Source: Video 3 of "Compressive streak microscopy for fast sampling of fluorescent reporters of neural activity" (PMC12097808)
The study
The authors build a one-photon fluorescence microscope that uses a digital micromirror device (DMD) to light only chosen spots and a galvo mirror to smear each spot's light along a streak on the camera, and test it in simulations, fluorescent beads and living zebrafish.

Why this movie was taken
It is the targeted-illumination recording, without galvo streaking, made to check the illumination and to obtain each neuron's spatial footprint. The fish is a 6-day-old Casper (nacre-/-, roy-/-) larva, paralysed with α-bungarotoxin and embedded in 2% agarose, with nuclear-targeted GCaMP6s (elavl3:h2b-GCaMP6s; brighter when calcium rises). The area is the dorsal habenula. The DMD lights small circles (radius 5 pixels) centred on neurons picked from an earlier widefield movie. Single greyscale view, 470 nm LED excitation. The field is stated as 800 × 600 pixels (289 × 217 µm); the file is 600 wide by 800 high. The recording is stated as 1 min at 5 Hz, but the file has 176 frames, so the real time per movie frame is unsure. No clock or scale bar is visible in the first and last frames.

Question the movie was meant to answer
When only chosen spots are lit, what fluorescence appears at and around each spot, and does it change over time?

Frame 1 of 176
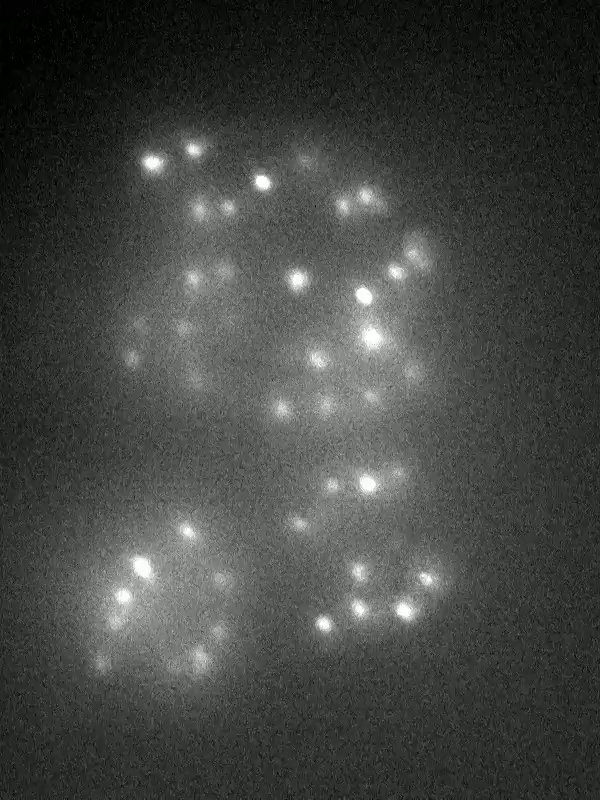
The dorsal habenula is a paired forebrain relay that, in zebrafish, receives olfactory, visual and other forebrain input and sends its output through the fasciculus retroflexus to the interpeduncular nucleus. Other recordings show that its neurons fire spontaneously, often in correlated groups of nearby cells (PMC12325729). Here each sampled neuron carries GCaMP6s on histone H2B, so the nucleus reports calcium: spiking opens voltage-gated channels, calcium enters the soma and spreads into the nucleus, and fluorescence rises and then decays over seconds, too slowly to resolve single spikes. α-Bungarotoxin blocks muscle acetylcholine receptors, so the fish cannot twitch while its brain stays active.

About forty selected neurons now appear as separate, roughly nucleus-sized spots. In the authors' widefield recording of the same field, a seam that is probably the midline separates two mirrored halves, each with cells around a dark core that is probably neuropil. Most of the larger group therefore lies in one habenula, whereas the row of three and the end nearest the smaller cluster probably share the other habenula with that cluster. The dark gaps are largely unlit tissue, not evidence of silent cells. Some nuclei are very bright and others barely exceed background, but a single frame cannot separate high calcium from stronger expression, better focus or shallower depth. The soft halos probably combine scattered light with labelled nuclei above and below. A calcium transient should brighten individual nuclei, whereas bleaching should dim many gradually.

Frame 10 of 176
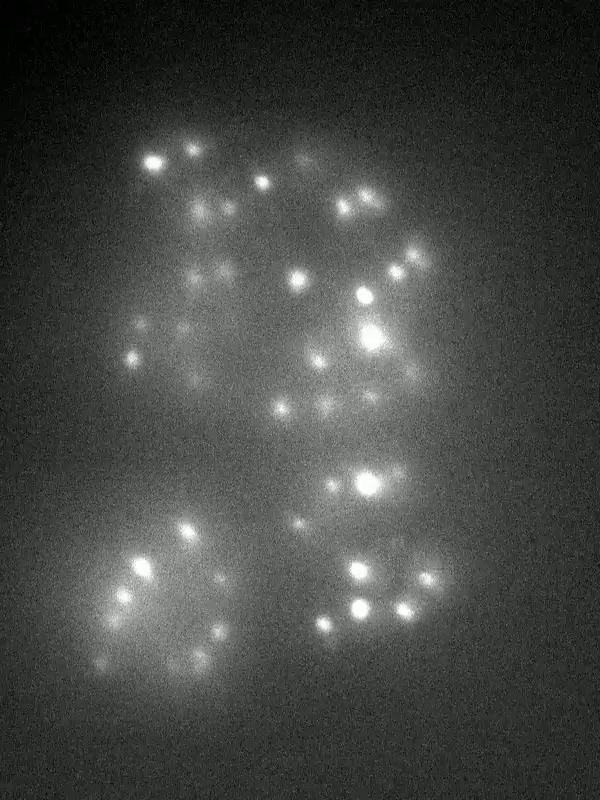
Individual habenular neurons are becoming active at different moments, which shows that at least some of the brightness differences are calcium signals. In the first two or three frames the already bright middle neuron of a row of three, one of two adjacent neurons in the nearby cluster, the very bright inner neuron of the larger group and a close pair at its far end all brighten, while several others hold or dim. The partner in the nearby cluster reaches its peak only around frames 6 to 7, and the neuron of the smaller cluster nearest the probable midline also starts to climb then. A faint neuron on the far side of the field rises later, toward frame 10.

These rises probably reflect bursts of spikes that load the nucleus with calcium faster than it can be cleared. Such selective increases argue against lamp fluctuation or general bleaching, and the stable positions make movement an unlikely cause. A few nuclei dim, perhaps as earlier calcium decays, though local bleaching remains possible. Brighter nuclei look larger because of scatter and display saturation, not swelling. With no stimulus described, the activity could be spontaneous, but the early cluster of rises also fits a response to the excitation light, since blue light activates some larval habenular neurons and suppresses others (PMC5670518).

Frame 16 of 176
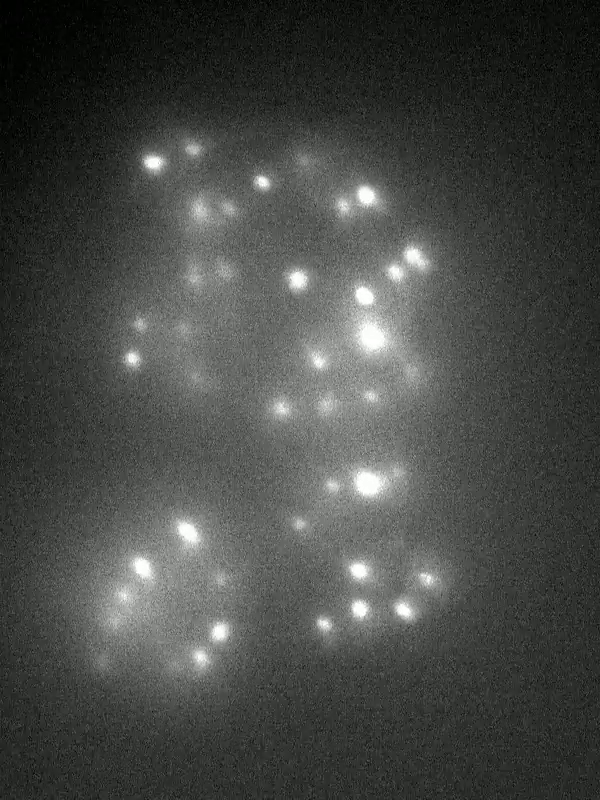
Calcium activity is now passing to a different subset of habenular neurons while some earlier signals fade. In the smaller, separate cluster, one neuron on the side facing the other groups and its close neighbour brighten almost together from about frame 11, while a third, at the cluster's end nearest the probable midline, continues a climb that had begun before frame 10. In the larger group, two touching nuclei near the edge rise in sequence, one becoming distinct around frames 11 to 12 and the other brightening over frames 14 to 16. Nearby, one neuron of a pair jumps at frames 15 to 16 while its partner dims.

Opposite changes in such close neighbours are hard to explain by lamp drift or uniform bleaching. The quick rises probably follow new spike bursts, and the slower dimming of a few nuclei fits calcium clearance and GCaMP6s unbinding. The paired onset in the smaller cluster could reflect shared input or local coupling, but chance overlap is equally possible from so few events.

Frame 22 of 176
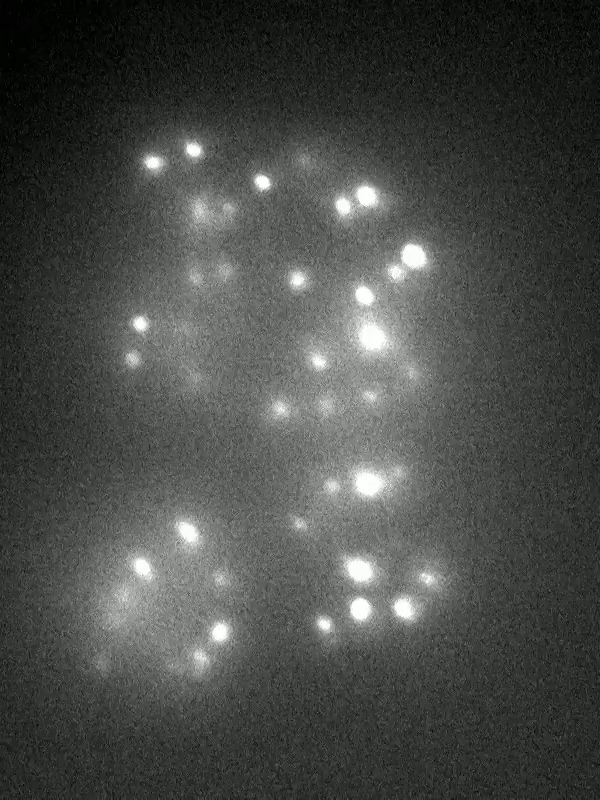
A local group of habenular neurons now becomes active nearly together, while other neurons take over from fading neighbours. At the end of the larger group nearest the smaller cluster, three neighbouring nuclei strengthen over frames 17 to 19 and stay bright, whereas two others beside them barely change. That selectivity argues against lamp drift or light spilling from one bright cell. Shared input or coupling could synchronise the three, but one episode cannot show it.

On the far side, two close neurons swap: one brightens over frames 17 to 20 as its partner dims. Later, around frames 21 to 22, one neuron in each of two other pairs brightens abruptly, probably with a new spike burst. One touching nucleus at the outer edge also keeps rising until its glare hides its partner.

In the smaller cluster, two nuclei fade over several frames, as expected if calcium is cleared after firing slows, while a bright neighbour holds its signal. The swap could reflect inhibition, but independent firing is equally plausible.

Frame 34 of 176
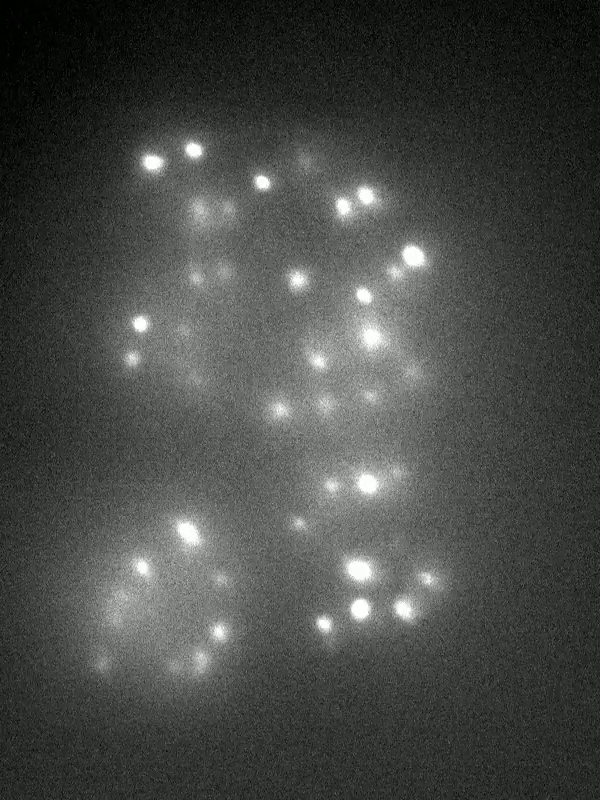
Several habenular neurons that were strongly active are now coming down, while one neuron shows most of a calcium transient. In the far-side pair that had just swapped, the neuron that had dimmed brightens again over frames 23 to 27, then loses most of that gain by frame 34. This fast rise and slower fall fits a short spike burst followed by calcium clearance and GCaMP6s unbinding. Its bright partner holds or rises slightly, so the fall is specific to one cell. In the close pair at the edge of the larger group, one nucleus climbs until about frame 24, stays high to frame 29 and has lost less than half its rise by frame 34. Its partner did not jump with it, so spill does not explain the rise.

The middle neuron of the row of three and the very bright inner neuron of the larger group also fade steadily, probably because firing slows, though bleaching of brightly lit nuclei could add to this. Bleaching cannot be the whole story: in the smaller cluster the neuron nearest the probable midline strengthens as two others fade, and an outer neuron at the far end of the larger group brightens by frame 26. Most faint neurons barely change, so they give no clear sign of new bursts here.

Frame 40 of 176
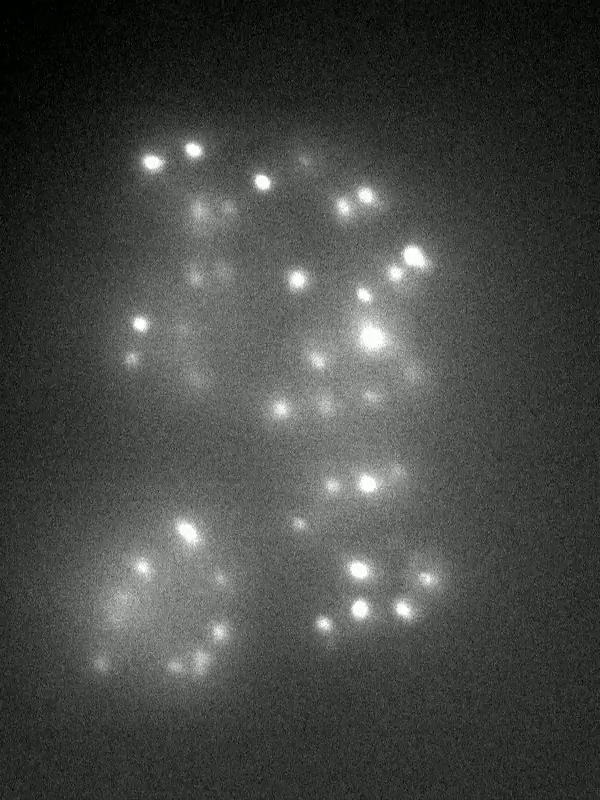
Two nearby habenular neurons in the larger group become active again within a few frames of each other, while others keep quieting. Beside the very bright neuron at the outer edge, a faint nucleus starts to strengthen around frames 37 to 38 and stands out clearly by frame 40. The bright neuron further inside the group also rises, mostly over frames 38 to 40, and its scattered halo spreads with it. These quick rises probably follow new spike bursts. Their near-coincidence could reflect shared input, but neurons between and around them do not rise with them, and one overlap could be chance.

Meanwhile, the middle neuron of the row of three keeps fading, as does one bright neuron near the end closest to the smaller cluster. Slow calcium clearance fits, with bleaching still possible for these two. In the smaller cluster, one faint nucleus strengthens slightly, while the remaining cells mostly hold steady or dim.

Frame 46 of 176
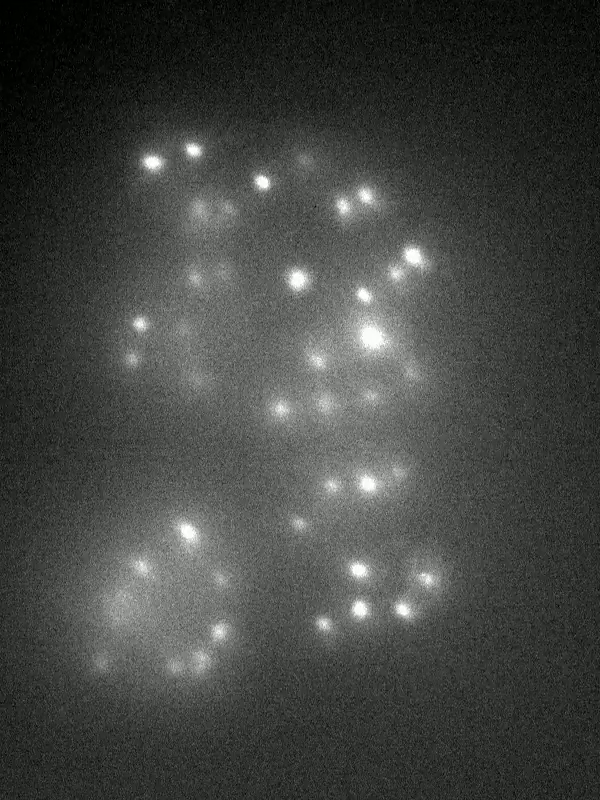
One isolated neuron in the middle of the larger group becomes active again while much of the sampled habenula quiets. Its nucleus sags slightly over frames 40 to 44, recovers a little at frame 45 and is clearly brighter by frame 46. No other neuron visibly jumps with it, so a change in lamp output is unlikely. A new spike burst probably caused the rise, though only its start is visible so far.

The two neurons that rose almost together before frame 40 now diverge: the one beside the outer-edge neuron fades again, while the very bright inner one holds its signal. Briefer firing in the first could explain this, but display saturation may hide a modest decline in the second. The outer-edge neuron, the middle neuron of the row of three and one neuron in the smaller cluster also dim gradually, which fits calcium clearance, with some bleaching possible.

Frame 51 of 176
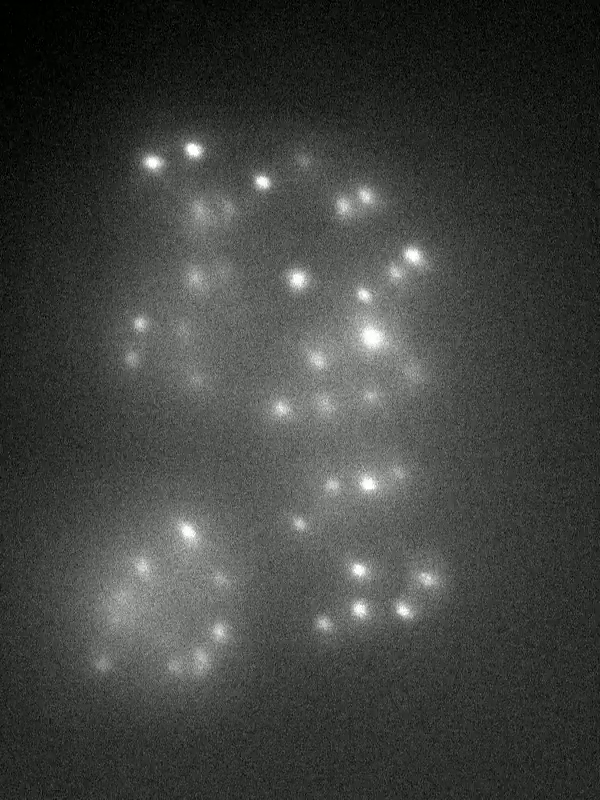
The sampled habenula is mostly quieting over this interval, but one neuron becomes active again. At the far end of the larger group, the neuron beside the very bright one fades to about frame 49 and then brightens over frames 50 to 51, probably with a new spike burst. The isolated neuron that had just brightened stays high for about three frames and then starts to fall by frames 50 to 51. Its activity was therefore probably brief, with calcium now being cleared from the nucleus and GCaMP6s unbinding.

The very bright inner neuron also loses signal, and its scattered halo shrinks with it, so it is now declining after outlasting the neuron that rose with it before frame 40. The middle neuron of the row of three and several nuclei at the end nearest the smaller cluster dim gradually too, as do two other bright neurons at the far end.

Because so many nuclei dim together, bleaching or a slight drop in excitation is harder to exclude here than in earlier intervals. Still, the one fresh rise and several faint neurons that hold nearly steady favour at least some cell-specific calcium decay.

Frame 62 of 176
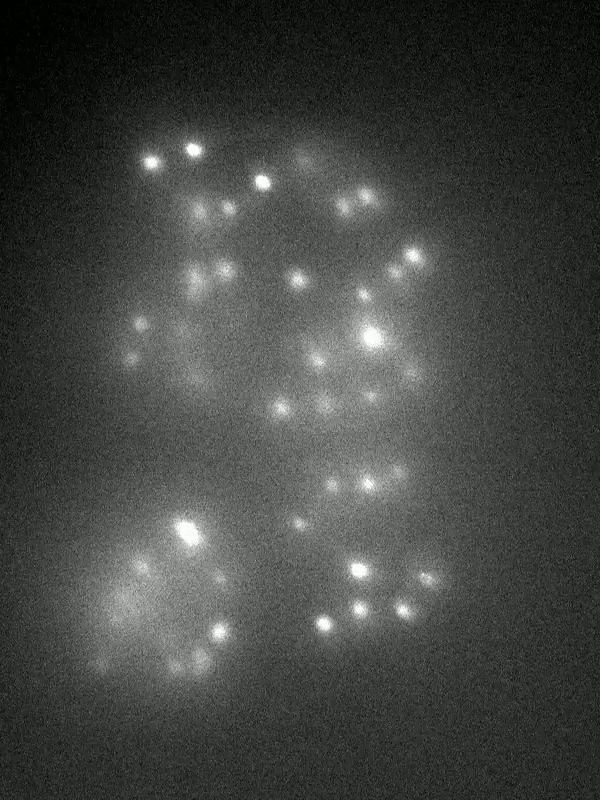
The quiet spell gives way to a new, staggered wave of activity in both groups of habenular neurons. Through about frame 55 many nuclei keep dimming. The outer-edge neuron then brightens by frame 57, and two faint neurons on the side of the larger group away from its very bright inner neuron become active: one stands out by frame 57, and the other strengthens from about frames 57 to 58. In the smaller cluster, the neuron nearest the probable midline climbs steeply over frames 57 to 60, and another strengthens by frames 60 to 62. By frame 62 the very bright inner neuron has rebounded, and two neurons at the end nearest the smaller cluster have brightened sharply. The isolated neuron, which had faded to about frame 60, also jumps at frames 61 to 62.

New spike bursts probably drive these rises. The middle neuron of the row of three keeps fading, so a lamp increase cannot explain them. The recoveries of the inner and isolated neurons make irreversible bleaching an unlikely main cause of their earlier declines. Shared input could recruit these scattered cells, but the spread of onsets also fits independent firing.

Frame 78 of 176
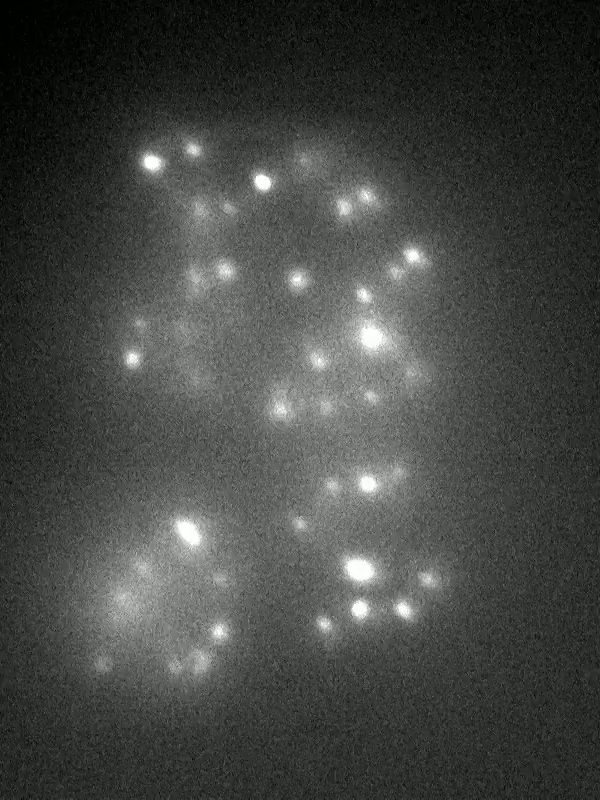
Habenular activity now returns to the middle neuron of the row of three as part of a loose burst of rises around frames 70 to 73. After its long fade the middle neuron stays low through about frame 70, jumps by frame 73 and remains high, so irreversible bleaching was not the main cause of its decline. Over almost the same frames the outer-edge neuron, one neuron of the far-end close pair, one neuron at the end nearest the smaller cluster and the isolated neuron brighten too. The isolated neuron had peaked around frame 65 and dipped to frame 71, so it probably fires twice in this interval. The very bright inner neuron dips and rebounds as well.

At the near end, the neuron that had jumped by frame 71 is followed by its already bright neighbour, which rises steeply around frame 75, while a third, which had just been active, fades. In the outer pair on the side away from the inner neuron, one neuron climbs from about frame 68 through frame 78 as its partner dims. Fresh spike bursts probably load the rising nuclei while calcium clears from the others. Shared input could explain the near-coincident onsets in what are probably both habenulae, but many neighbours hold steady, so it would have to be selective; independent firing remains possible.

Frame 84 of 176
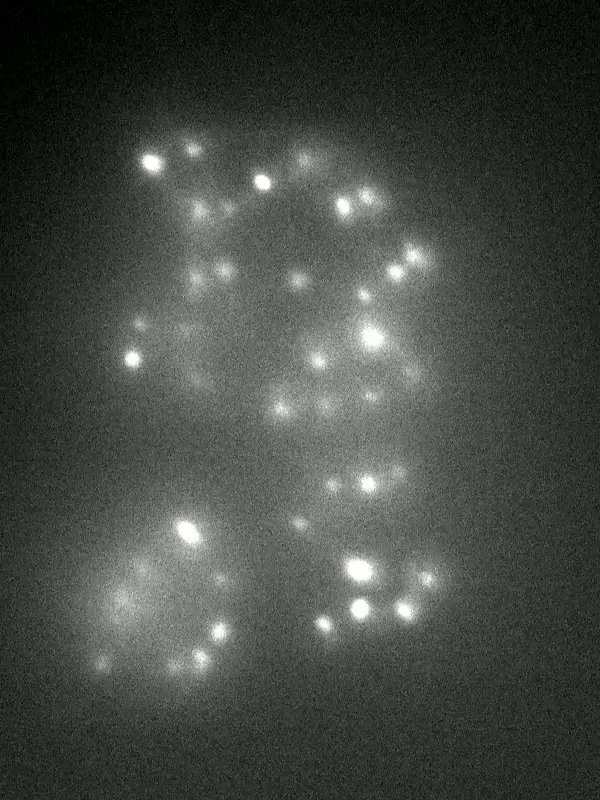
Several habenular neurons in the larger group and at its end nearest the smaller cluster now become active almost together. In the close pair at the far end and the pair at the outer edge, one nucleus each strengthens from about frame 79, reaches its height by frames 81 to 82 and stays bright, while its partner gains less. Within a frame or so, two neurons at the margin of the near end also brighten sharply, and a third, already bright, rises further, so the near-coincident onsets probably involve both habenulae. New spike bursts probably load these nuclei with calcium. The matched timing could reflect shared input, but it would have to single out particular neurons, and chance overlap remains possible.

In the smaller cluster, a neuron that had softened strengthens again by about frame 82, and one nucleus of an adjacent pair sharpens later, around frames 83 to 84.

The isolated neuron fades steadily and the middle neuron of the row of three dims slightly, which fits calcium clearance after firing slows and argues against a lamp increase.

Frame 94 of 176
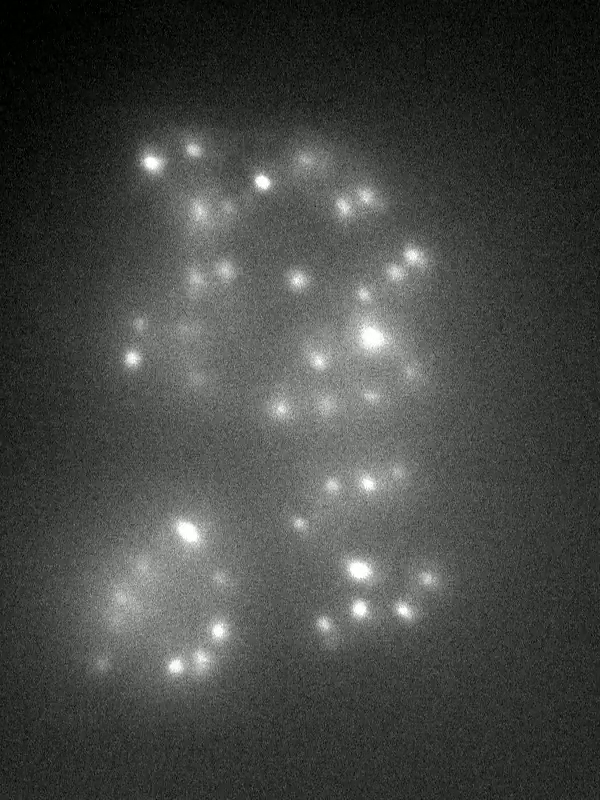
The isolated neuron in the middle of the larger group fires again, giving a fairly complete calcium transient while activity elsewhere is mixed. Its nucleus brightens by frame 86, stays high to about frame 89, then fades slowly and by frames 93 to 94 is still above its starting level. A brief spike burst followed by slower calcium clearance and GCaMP6s unbinding fits this shape. The outer-edge neuron and one neuron of the far-end close pair brighten within a frame or two of it, so it is not alone, though their overlap could be chance.

In the smaller cluster, the fainter neuron of the adjacent pair climbs more gradually from about frame 86 and by frame 94 outshines its partner, which had sharpened around frame 84. Its slower climb suggests repeated bursts that add calcium faster than it is cleared.

Most of the neurons recently active at the end nearest the smaller cluster now decline, as does the middle neuron of the row of three, and by frame 94 the far-end and outer-edge pairs have dimmed too. Bleaching may contribute, but the selective rises argue against a simple drop in excitation.

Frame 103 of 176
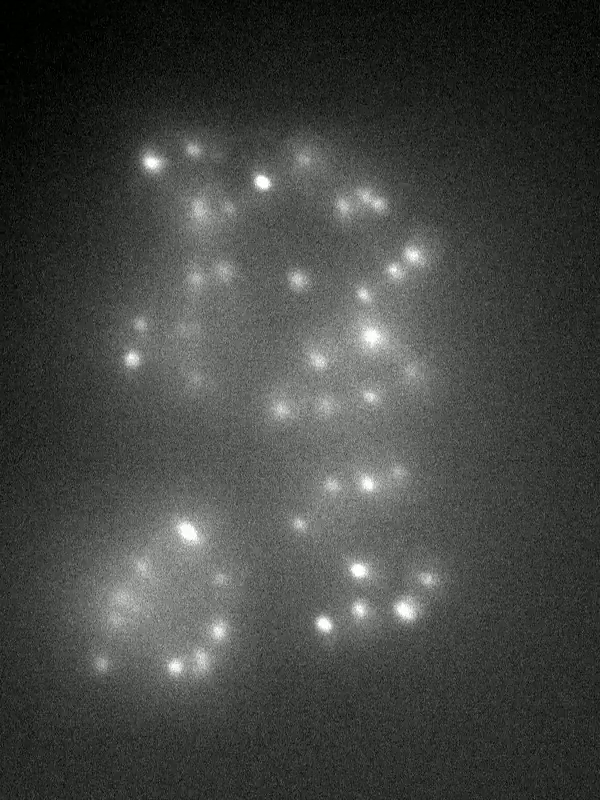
Activity at the end of the larger group nearest the smaller cluster now passes from one set of neurons to another. A modestly bright neuron on the side facing the smaller cluster jumps between frames 96 and 98 and stays high. A second neuron, on the opposite side of this local set, climbs over frames 97 to 101, while two between them, including the brightest at frame 94, fade. New spike bursts probably load the two risers, as calcium clears from the other two. Inhibition could produce this handover, but one episode cannot separate it from independent firing.

The isolated neuron brightens again over frames 94 to 96 before its previous transient has fully decayed, then fades through frame 103. Such overlapping transients show that it bursts again within about ten frames. Near the far end, a previously indistinct neuron emerges beside a close pair by about frame 99 and remains visible. In the smaller cluster, a faint neuron on the side away from the larger group strengthens by frame 103.

The very bright inner neuron keeps dimming, which fits calcium decay, with some bleaching possible. The scattered rises again argue against a general change in lamp output.

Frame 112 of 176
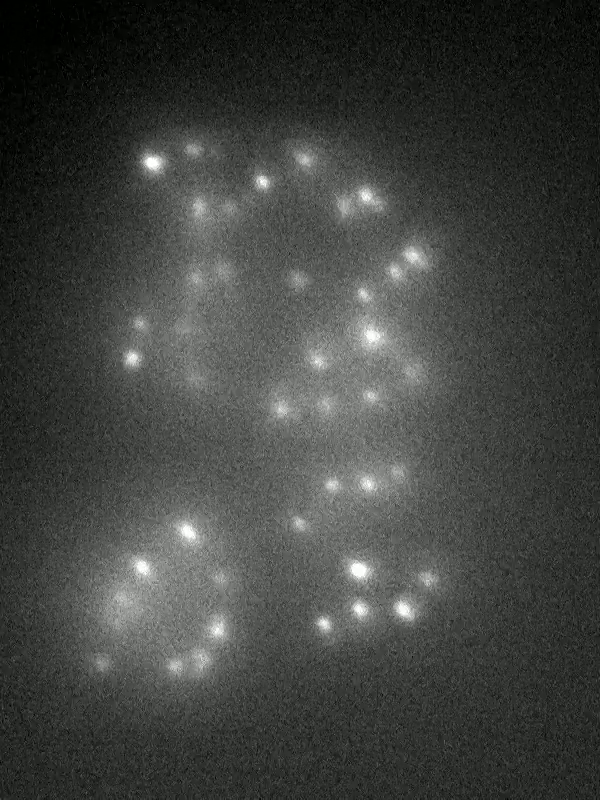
A few habenular neurons in both groups now become strongly active within a few frames of each other, while much of the earlier activity decays. In the smaller cluster, a faint neuron on the side away from the larger group brightens over frames 105 to 109 and stays high, as the neuron facing the larger group and another at the opposite end fade. Near the far end of the larger group, the middle of three crowded nuclei rises by about frame 109 while its neighbours hold or soften.

New spike bursts probably load these two nuclei with calcium. A smaller rise around frames 106 to 107 in one neuron of the row of three, next to its dimming middle neuron, again shows cell-specific change. These near-coincident onsets could reflect shared input, or chance.

The isolated neuron falls almost to background with no new burst, completing its slow decay. At the end nearest the smaller cluster, one bright neuron strengthens while two others dim, consistent with calcium clearance, perhaps with some bleaching.

